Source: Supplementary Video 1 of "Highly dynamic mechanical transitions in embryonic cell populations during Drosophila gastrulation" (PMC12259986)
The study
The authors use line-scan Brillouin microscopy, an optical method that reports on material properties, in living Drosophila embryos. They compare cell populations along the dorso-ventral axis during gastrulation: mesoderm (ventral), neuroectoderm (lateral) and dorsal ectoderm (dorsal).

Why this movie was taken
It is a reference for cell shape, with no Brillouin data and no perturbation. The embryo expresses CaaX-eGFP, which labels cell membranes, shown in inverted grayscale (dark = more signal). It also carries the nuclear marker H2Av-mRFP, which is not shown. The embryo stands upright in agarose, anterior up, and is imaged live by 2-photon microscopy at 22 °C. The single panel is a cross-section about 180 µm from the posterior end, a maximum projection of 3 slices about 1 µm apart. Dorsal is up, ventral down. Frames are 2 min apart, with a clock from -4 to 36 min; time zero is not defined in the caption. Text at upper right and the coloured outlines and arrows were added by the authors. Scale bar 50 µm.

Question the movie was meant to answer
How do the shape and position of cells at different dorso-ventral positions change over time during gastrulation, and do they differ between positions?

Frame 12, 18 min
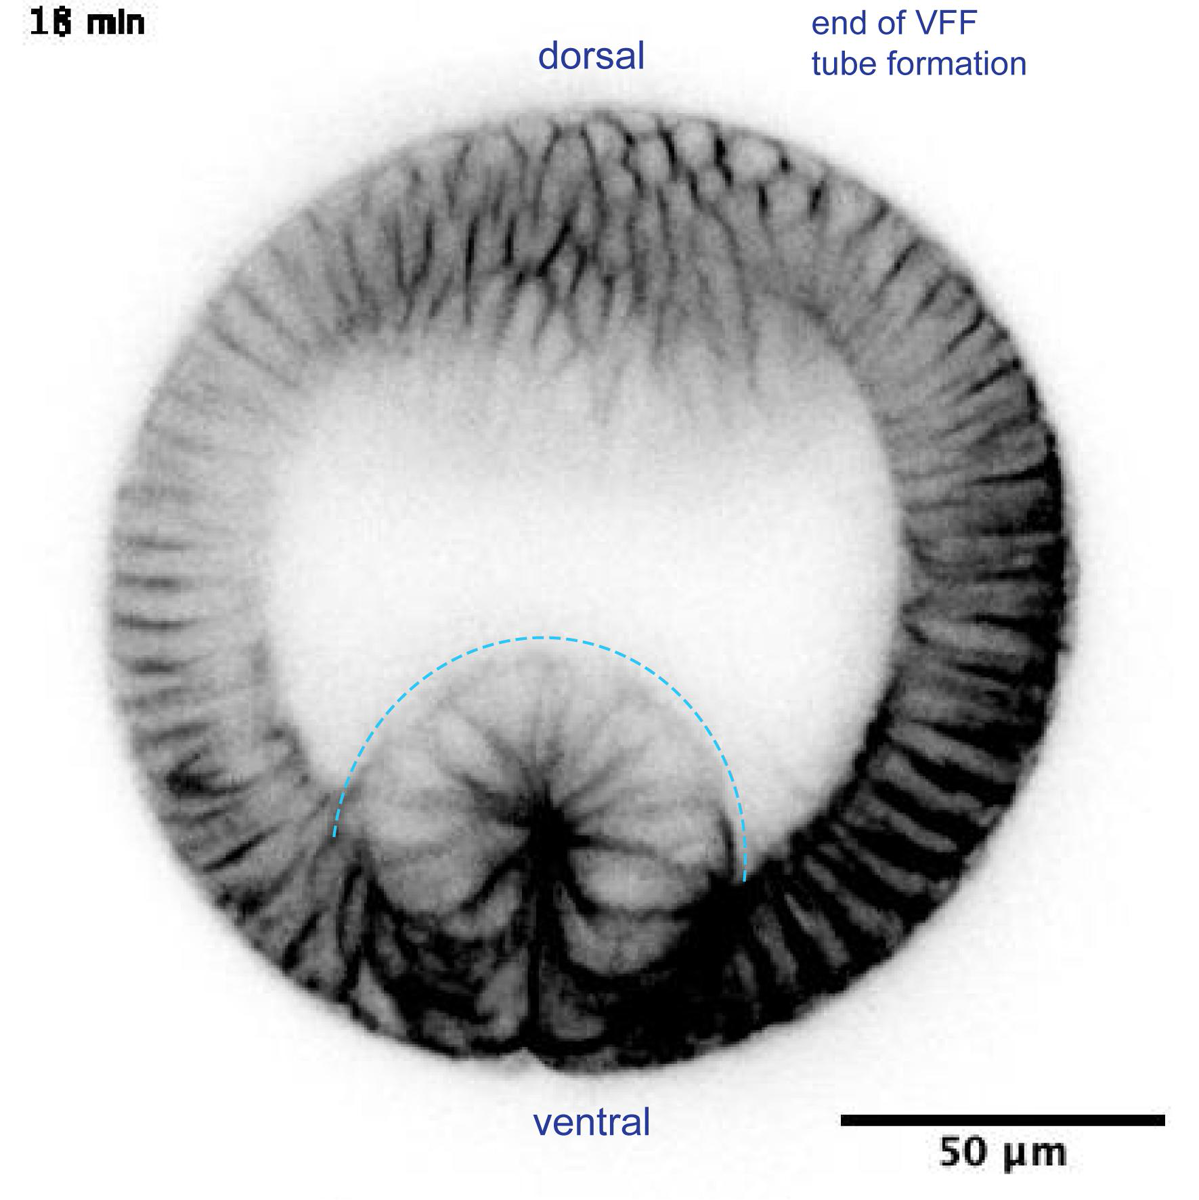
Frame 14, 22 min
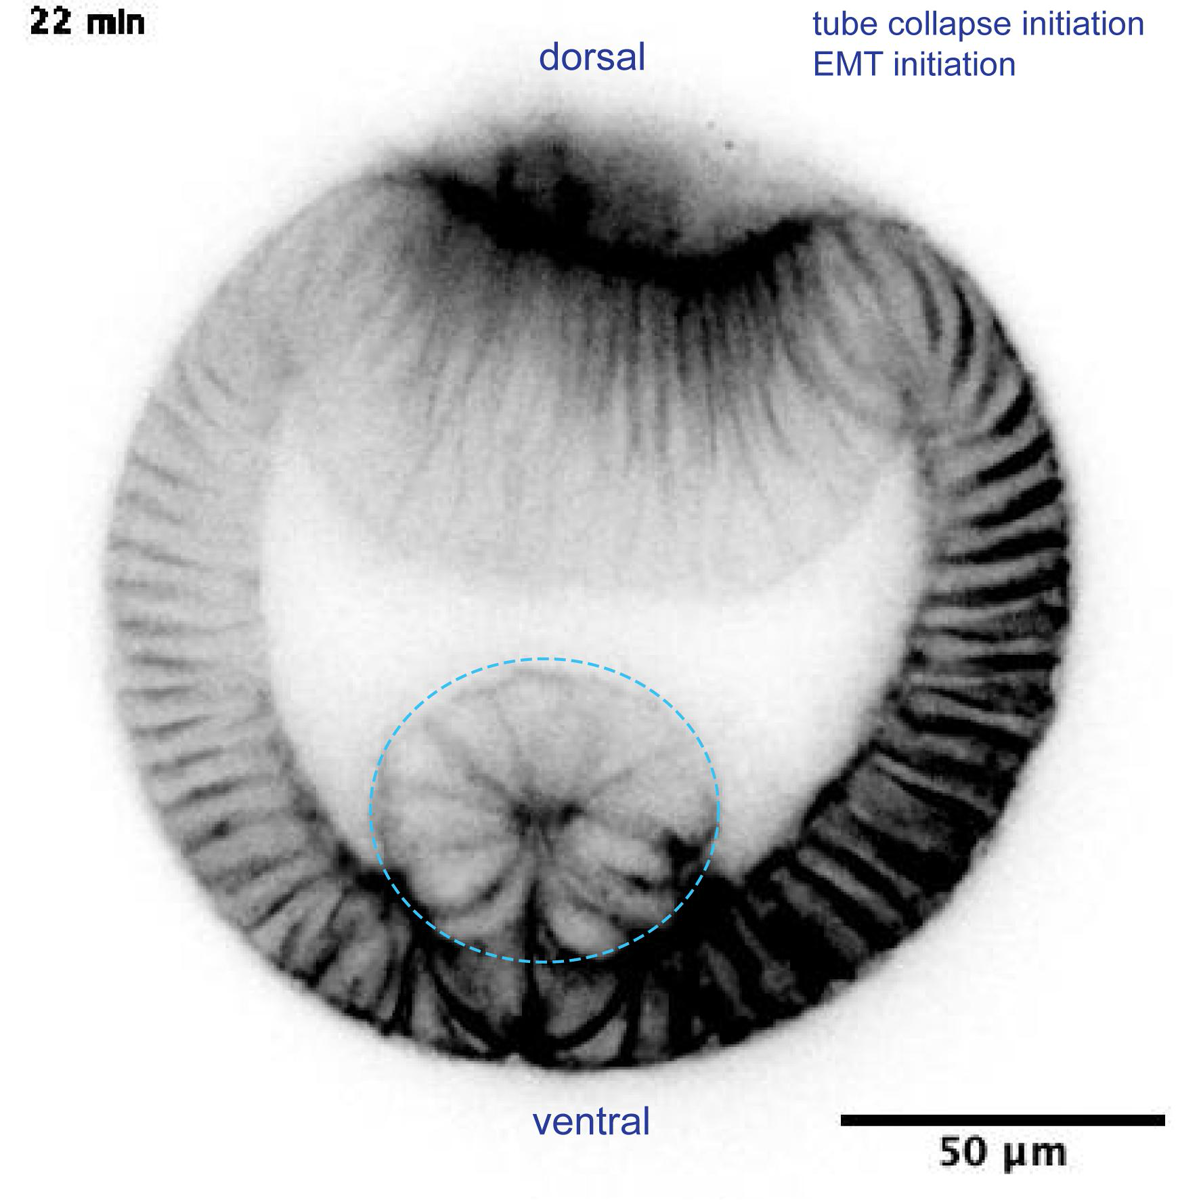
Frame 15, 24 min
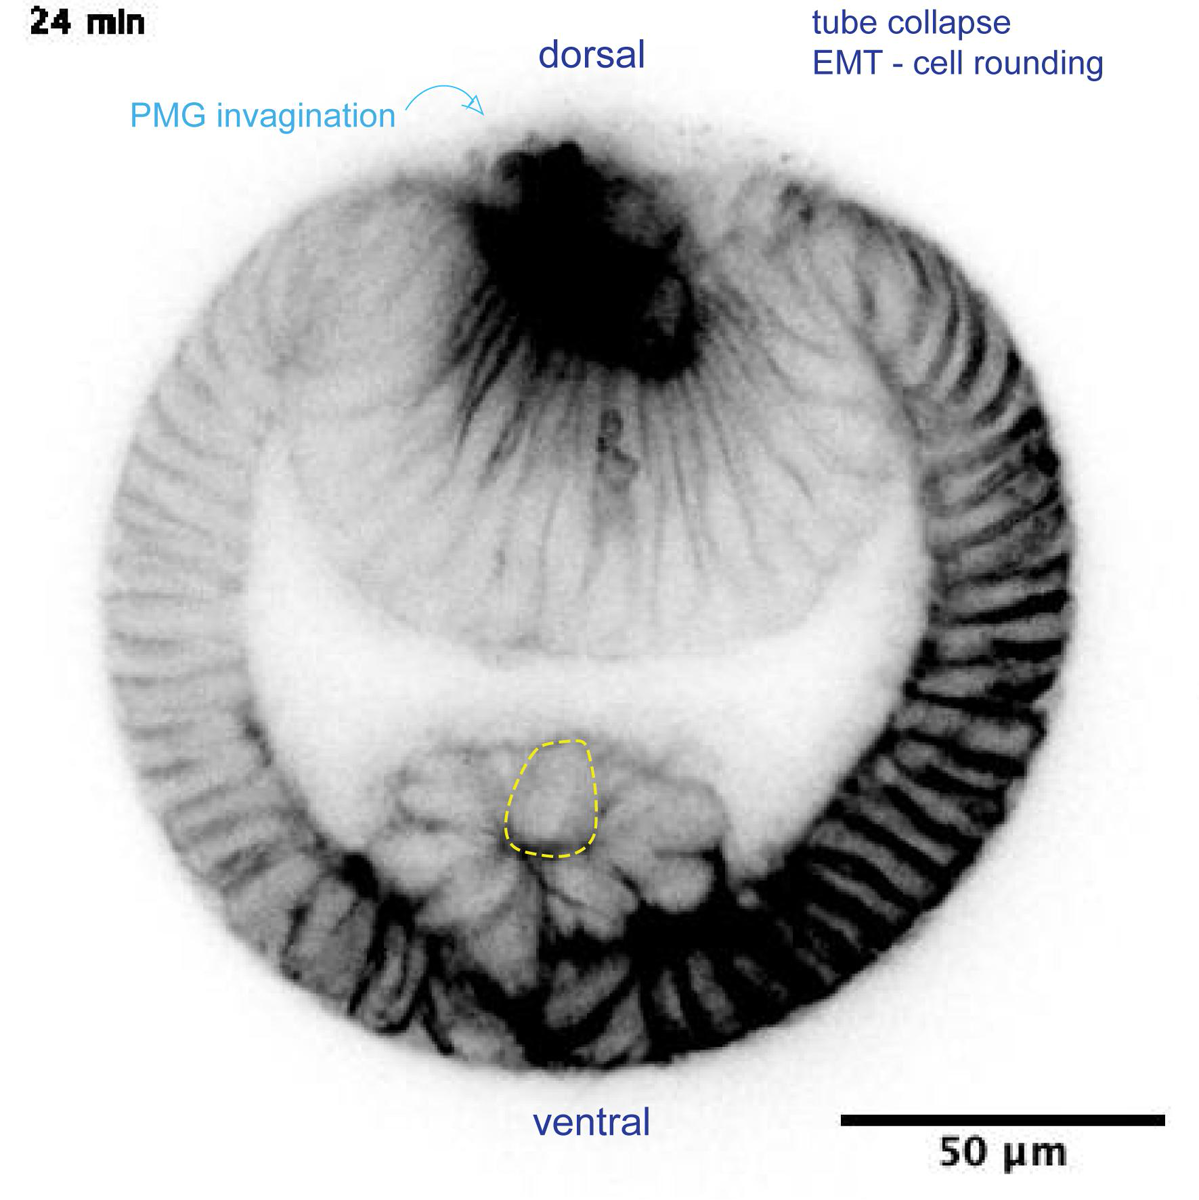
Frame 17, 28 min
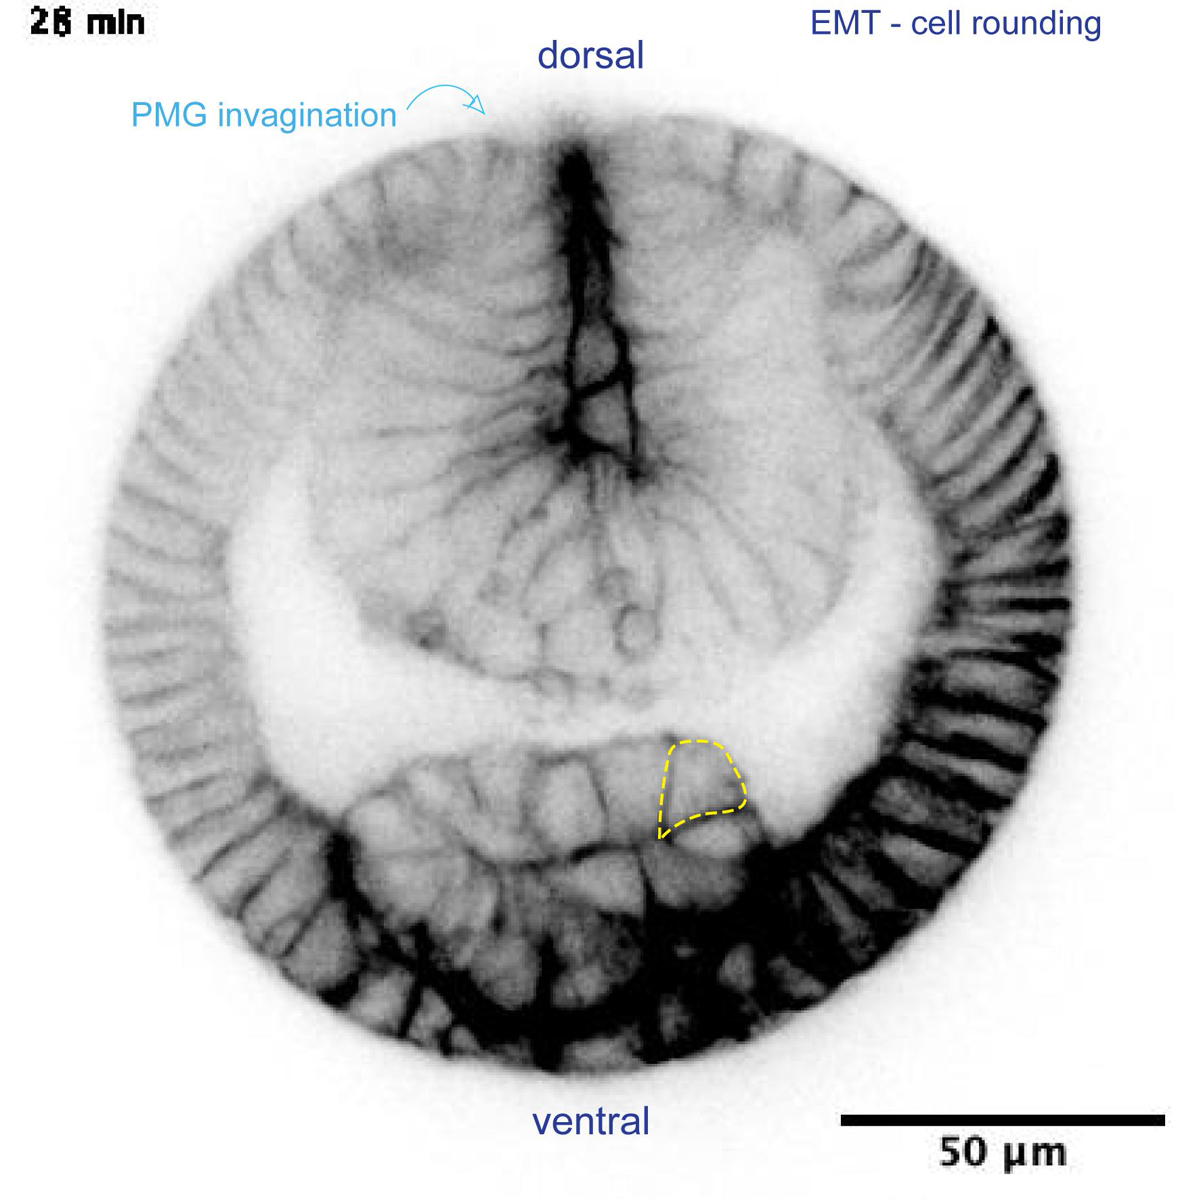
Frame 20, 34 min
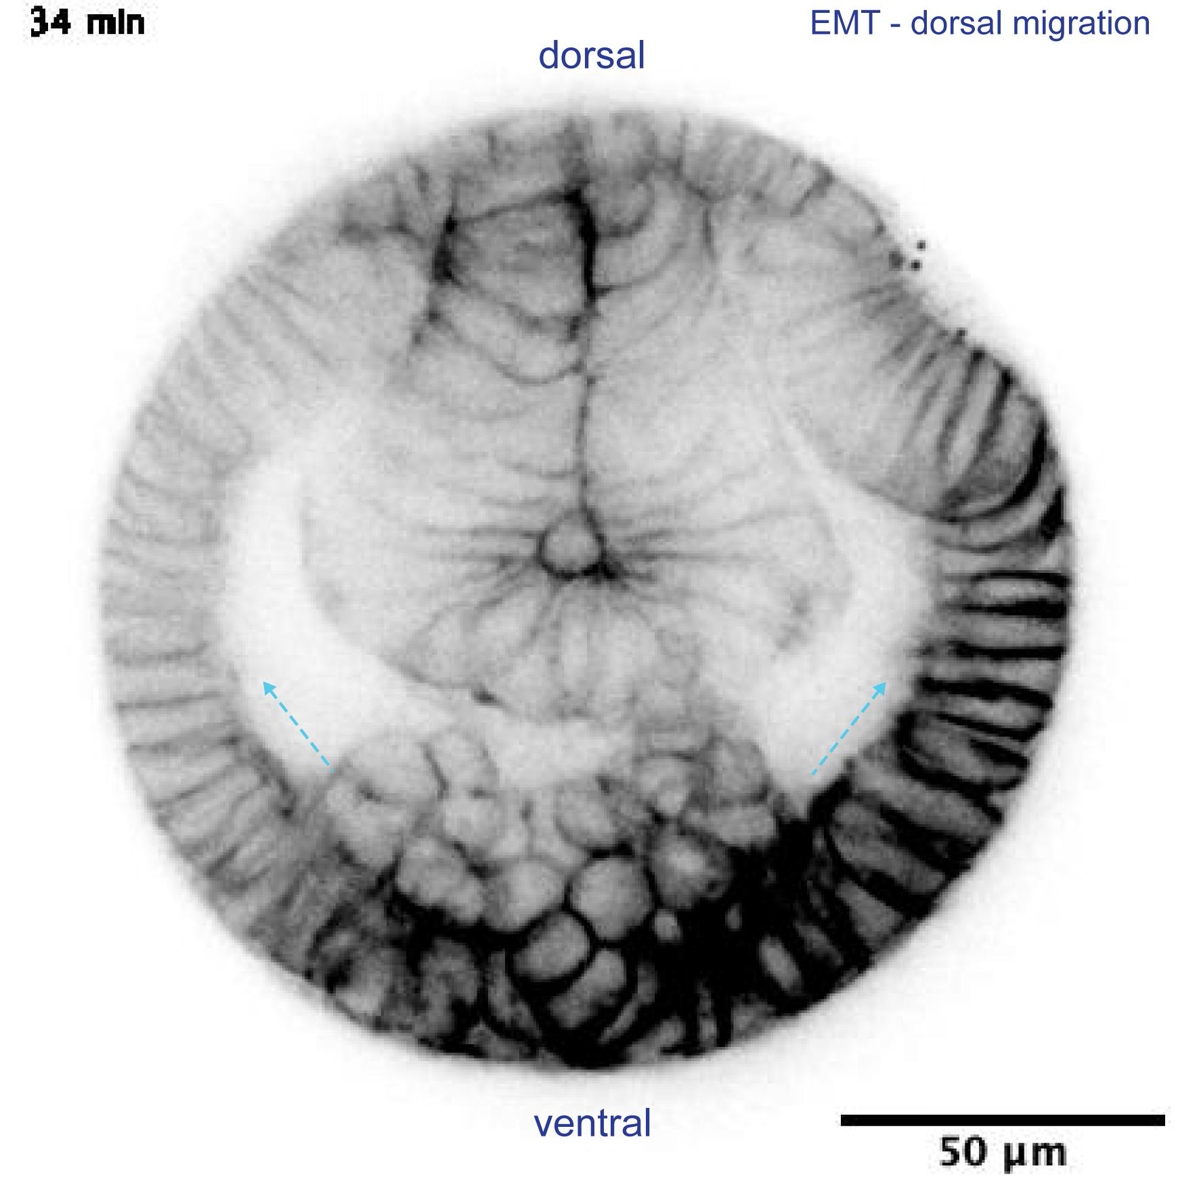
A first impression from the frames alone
Round membrane-bound profiles appear progressively deeper in the invaginating midgut. Frames: at 24 min an irregular membrane-dense profile sits just below the apical focus, among tall midgut cells. At 26 min a ring about 6-7 µm wide lies deeper. At 28 min two rings lie deeper still, and other round outlines sit at the basal edge. By eye, the distance below the apical focus grows from about 13 to 21 to 25 µm, so the profiles advance relative to the epithelium and are not simply carried with it. Inference: they could be one or a few bodies moving basally, such as an early transmigrating pole cell, an extruded cell or fragment, or a large internalised membrane compartment. They could also be basal blebs pushed out by apical constriction, or unrelated bodies crossing the plane. Established knowledge: pole cells normally cross the midgut wall well after this stage, so passage now would be early. The rings look small for intact pole cells.

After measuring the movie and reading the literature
Round membrane-bound bodies inside the forming fly gut
In one fly embryo, five small membrane-outlined bodies (about 5 to 7 micrometres wide where measured) were seen across three of 21 frames inside the wall of the infolding hindmost gut, but the movie is too slow and too thin a slice to show that any of them travels inward.

What the bodies are, and whether any moves, could not be tested: the nuclear channel, adjacent slices, faster frames, markers and a second embryo are all missing. What can be kept is smaller: five closed membrane profiles inside the posterior midgut wall, in 3 of 21 frames of one embryo.

As the midgut folds inward, its tall cells fan out from a membrane-dense apical pocket towards the yolk. At 24, 26 and 28 min small rounded outlines lie within this wall. A ring filter scores 18.3 and 14.5 on the main rings at 26 and 28 min and about 7 on each of two stacked profiles at 24 min; other hits in the wall in those frames are 5.3 or less. They are about 5-7 µm wide. The fifth, an upper ring at 28 min, is visible but was missed by the filter. Similar clear rings were not seen mid-wall later, though faint rounded outlines at 34 min were not scored.

The claimed advance is not secure: 0 of 5 profiles is shown to be the same body in two frames. Following the lower profile gives 12.8, 18.2 and 23.1 µm below the apical surface, near the reader's numbers. But two profiles exist at 24 and 28 min. From 26 to 28 min the nearby tissue appears to shift ventrally 4-5 µm; a ring carried with it lands within 1.4 µm of the upper ring, so no migration is needed. That shift is itself weakly supported: 3 of 12 patches pass the null, and only one of them excludes the ring.

The section is fixed and about 3 µm deep. In Video 9, another embryo, the midgut cleft moves forward at 0.5-5.2 µm/min. At the fast end, different tissue is seen in each frame; at the slow end, one 6 µm body could remain in view throughout. A travelling pair is therefore possible, and the shared lateral position, the repeated pairing and the rising depth fraction from 24 to 26 min favour it. I put separate profiles at 55% and true movement at 35%.

An intact pole cell is unlikely: the rings are small, and the nearest opened paper images transmigration at stage 9-10 (PMC7479147), after this movie ends. Oblique cuts through rounded cell ends, fragments, or a large internal compartment remain.

The paper's Supplementary Fig. 1 reuses this movie without mentioning the bodies, and keyword searches of text and supplements found nothing. Three other movies do not show the deep wall. Nine literature searches found no match. This is a lead from one embryo; the unshown nuclear channel is the first check.

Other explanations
MOVEMENT. 1. One body or pair moving basally (about 35%). For: constant lateral position, repeated pair, rising fraction, slow-flow argument. Against: the 6.5-7.6 µm tissue-relative step from 26 to 28 min rests wholly on pairing; the other pairing removes it. (Remaining about 10%: tissue rotation or unrelated bodies crossing the plane.)
IDENTITY (separate question). 2. Intact transmigrating pole cell (under 5%). Against: rings are small (pole cells about 10 µm, established knowledge); transmigration is imaged at stage 9-10 with endoderm EMT, while this movie ends at stage 8. No marker.
3. Pole-cell or somatic fragment or corpse inside or between midgut cells (about 25%). For: size, closed outline, irregular dense neighbour at 24 min. Against: no death, nuclear or germ-cell marker.
4. Large internal membrane compartment (about 20%). For: CaaX outline, apparently within a cell column. Against: 5-7 µm is very large for an endosome.
5. Oblique cuts through cell ends, interdigitating cells or basal blebs (about 40%). For: rounded basal-edge profiles at 26-28 min, curved wall. Against: main rings are darker than neighbouring borders and lie mid-wall.
6. Mitotic rounding (about 10%). Against: expected apical and larger. Nuclear channel not shown.
7. Noise or overlay: rejected; rings span many native pixels (about 0.44 µm) and no overlay lies there.

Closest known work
Nearest opened: PMC7479147 (passages), two-photon imaging of germ cells separating in the midgut cavity and transmigrating as endoderm undergoes EMT, stage 9-10. Same: bodies crossing the same wall. Differs: later, labelled whole cells. Left as new: only unidentified 5-7 µm membrane profiles in the wall before that stage, in one embryo.
PMC4542285 (opened, passages): Neurl4-reduced pole cells bud Vasa-positive vesicles. Differs: mutant, stages 5 and 10, not shown within the midgut wall.
PMC3753550 (not opened, search abstract only): apical tubular endocytosis. Differs: tubules and endosomes, not 5-7 µm rings.
PMC7054018 (opened, passages): gastrulation review, midgut invagination; no ring bodies in passages read.
PMC4636290 (opened, passages): endoderm invagination; none in passages read.
PMC2911388 (opened): only its references matched.
No match in 9 searches, limited to openly licensed titles and abstracts.

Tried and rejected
First ring detector returned no output; replaced by a native-scale version. Automatic basal edge at 28 min locked on mesoderm. Registration from 24 to 26 min too weak to use; its one strong patch is dominated by the basal boundary. Right ectoderm also matched variably (0.38-0.67 from 22 to 28 min, against 0.68-0.83 on the left), so poor midgut matching does not prove axial flow. The filter also scores lumen profiles highly and missed one visible ring. Dark bodies on the left basal edge at 28-32 min could not be linked to the rings. Videos 2, 6 and 9 cannot show the deep wall. Germ-cell timing not found in PMC2911388.

